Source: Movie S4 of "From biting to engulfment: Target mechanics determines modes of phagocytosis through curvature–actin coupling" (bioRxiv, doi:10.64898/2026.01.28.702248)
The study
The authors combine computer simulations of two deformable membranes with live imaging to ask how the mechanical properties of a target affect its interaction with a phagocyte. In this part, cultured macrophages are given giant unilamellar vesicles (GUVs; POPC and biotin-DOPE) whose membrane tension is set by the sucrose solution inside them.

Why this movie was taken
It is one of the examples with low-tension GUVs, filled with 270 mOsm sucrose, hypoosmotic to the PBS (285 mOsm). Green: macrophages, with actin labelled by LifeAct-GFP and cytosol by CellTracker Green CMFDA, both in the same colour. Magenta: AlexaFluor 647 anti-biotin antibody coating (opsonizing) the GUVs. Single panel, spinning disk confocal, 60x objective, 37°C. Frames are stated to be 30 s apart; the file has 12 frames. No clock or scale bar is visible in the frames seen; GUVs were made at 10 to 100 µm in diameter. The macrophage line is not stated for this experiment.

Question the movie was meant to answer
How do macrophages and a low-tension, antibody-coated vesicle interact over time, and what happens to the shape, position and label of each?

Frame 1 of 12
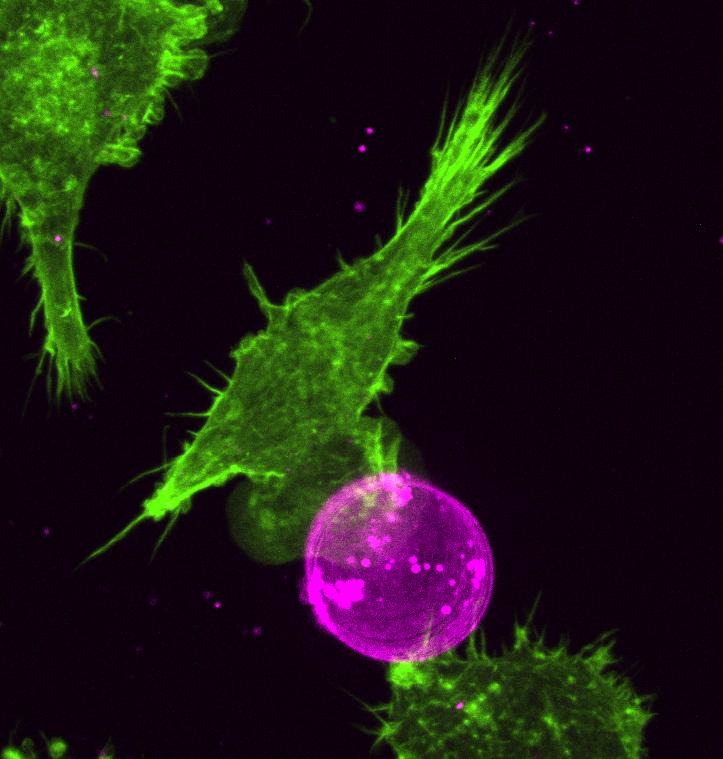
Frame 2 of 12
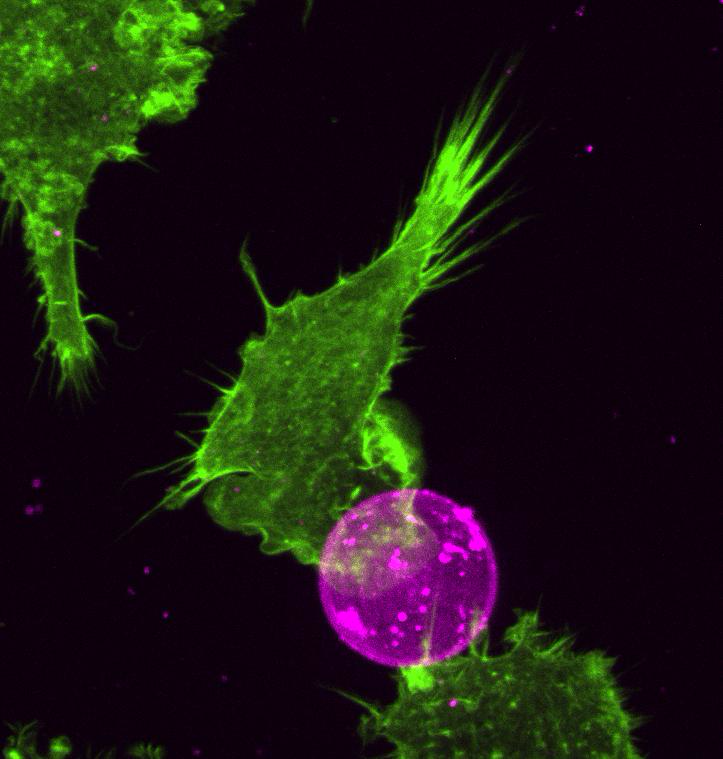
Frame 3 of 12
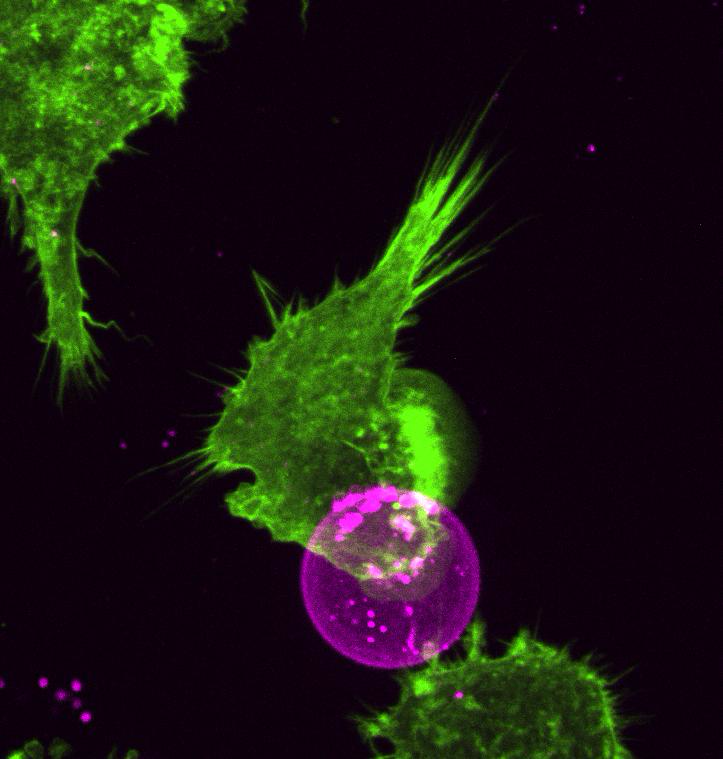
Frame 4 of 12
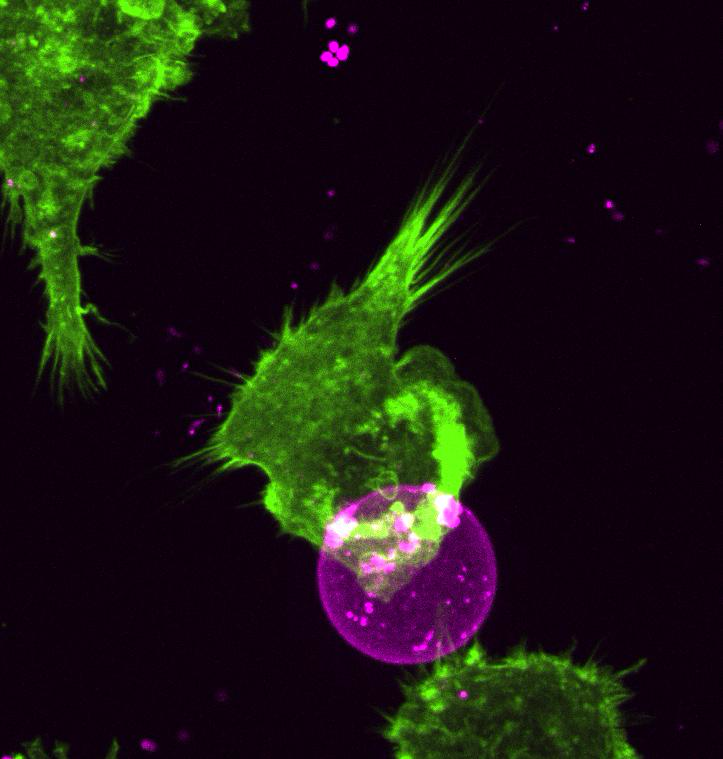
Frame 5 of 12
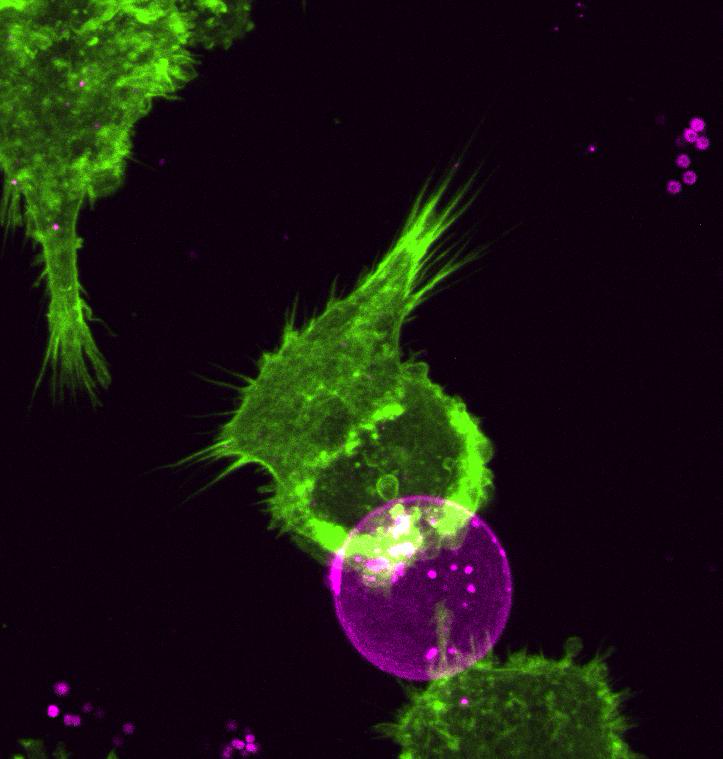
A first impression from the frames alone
The macrophage may be harvesting pre-existing buds or stuck satellite vesicles, not biting fresh membrane. Seen: the GUV already carries many small, rounded, similar-sized antibody bodies in frames 1-2, including on faces no cell touches. Similar rounded bodies line the contact in frame 3, pack the pad in frames 6-8, and lie over the macrophage in frames 9-12. The GUV stays round and nearly the same diameter. Established: the anti-biotin IgG is bivalent and could bridge biotin-lipid on two vesicles; osmotic deflation can store excess membrane as buds. Inference: the cell may sweep up preformed buds or satellite vesicles, which would cost the main membrane almost nothing and explain the unchanged size. Low tension could then favour 'nibbling' partly because deflated vesicles carry more buds. This is an alternative to receptor-driven extraction that the notes did not consider.

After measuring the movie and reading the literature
Some "bites" may be lumps already on vesicle
All eight vesicles that could be judged before any macrophage touched them (five slack, three taut) already carried bright antibody-rich lumps, so some "bites" may be lumps swept up rather than fresh cuts, but no single lump could be followed from vesicle into cell.

Does this macrophage cut new pieces from a slack vesicle, or collect lumps already there? The decisive test, following one lump from vesicle to cell, cannot be done here: frames are 30 s apart, the vesicle turns, and each frame looks like a projected stack in which moving objects repeat as strings or rings.

The lumps themselves are real and early. The main vesicle bears over twenty small bodies plus large patches in frames 1-2, some away from both cell contacts, though one cell already touches it. In the two other movies opened, 8 of 8 vesicles that no cell touched carried lumps or patches: 5 of 5 slack and 3 of 3 taut. One taut vesicle, already touched, is smooth except at the contact, which speaks for clustering there. Antibody then builds up at both cell contacts, and a cluster is left over the upper cell when the vesicle sits apart. Whether it is inside the cell is not shown.

How much could be harvested? In frame 2 the bright stock is 1.2-2.5 times the final cluster, but stock away from the contacts is only about 0.6 of it. Fading makes the balance uncertain.

Two points from my first report are withdrawn. The spot I used to exclude bleaching was saturated; two other spots fade by 40% and 46%, so most of the coat's 54% dimming may be bleaching. The growth in lump signal came from a relative threshold; at fixed thresholds there is none from frame 2 to 12. A mixed process remains my choice at 45%, because contact signal jumps far more in frames 2-3 than it falls at the sides. Pure harvesting rises to 25%.

That low tension acts by making more buds is not supported, as taut vesicles have lumps too, but amounts could not be compared. Antibody bridging is untested, and PEG-lipid was added to prevent aggregation.

The source calls the puncta 'bites'. Its Fig. 7C starts, by eye, at movie frame 7, after the earlier lumps, and the text searched does not discuss them. The nearest paper, PMC12716991, finds lipid dye in bites and names free small vesicles as a confounder; capture of a pre-existing antibody-rich site is known for B cells. What is left as new is the caution that attached lumps may be counted as bites. A lipid dye, a lumenal dye and fast z-stacks starting before contact would decide it.

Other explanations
A. Pure harvesting, almost no cost to the main membrane: about 25%, raised from 15% because the bleaching check removed my main objection. For: stock 1.2-2.5 times the cluster, radius steady, untouched GUVs carry bodies. Against: remote stock alone is too small; fast rise at contact in frames 2-3; radius error of 1-3 px hides a few per cent area loss.
B. All fresh bites (authors' reading): about 15%. For: contact rise within 30 s; lipid dye in bites in the sister paper, though this fits bud capture too. Against: abundant earlier bodies. S2 frame 1, with a patch only at the contact, favours B or C for that vesicle.
C. Antibody clustering at the contact without membrane removal until late: about 15%. For: same rise. Against: bodies on untouched GUVs need another origin.
D. Projection artefact: inflates counts; does not explain large patches in 3 of 3 movies.
E. Low tension favours nibbling by giving more buds: not supported, since 3 of 3 untouched taut GUVs also carry bodies; not refuted, because the amount could not be compared (the patch-fraction measure counted the bright coat itself). IgG bridging: untested; PEG2K-DSPE was included to block aggregation.

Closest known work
Nearest: PMC12716991 (opened, passages). Same system; slack GUVs nibbled, bites contain lipid dye plus antibody; names small vesicles formed with the GUVs as a confounder and size-separates. Not addressed in the passages read: bodies attached to the GUV as a source of bites. That is what is left as new.
PMC3022012 (opened, passages): RAW macrophages capture pre-existing antibody-rich uropods on B cells; authors leave open target-made enrichment or receptor clustering. Same idea, but active target cells.
PMC11838726 (preprint of the first), PMC6682677 and PMC6128830 (T-cell microvilli), PMC11214096 and PMC6081385 (deflated vesicles form nanotubes): search abstracts only.

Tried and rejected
Non-fading reference spot: withdrawn, it was saturated; unsaturated spots fade 40-46%. Body growth from the relative threshold: withdrawn as evidence, not robust at fixed thresholds. S3 coat comparison (nibbled 66 to 54 v control 134 to 123 in frames 4-8; 66 to 44 v 134 to 100 by frame 15): one control, itself touched by a cell in later frames, so weak. Taut v slack patch fraction: failed measure. Counts as discrete vesicles: rejected. Frame 11 circle replaced by hand. False Hough circles ignored. Body size in micrometres not claimed. Sizing script stopped on one frame.

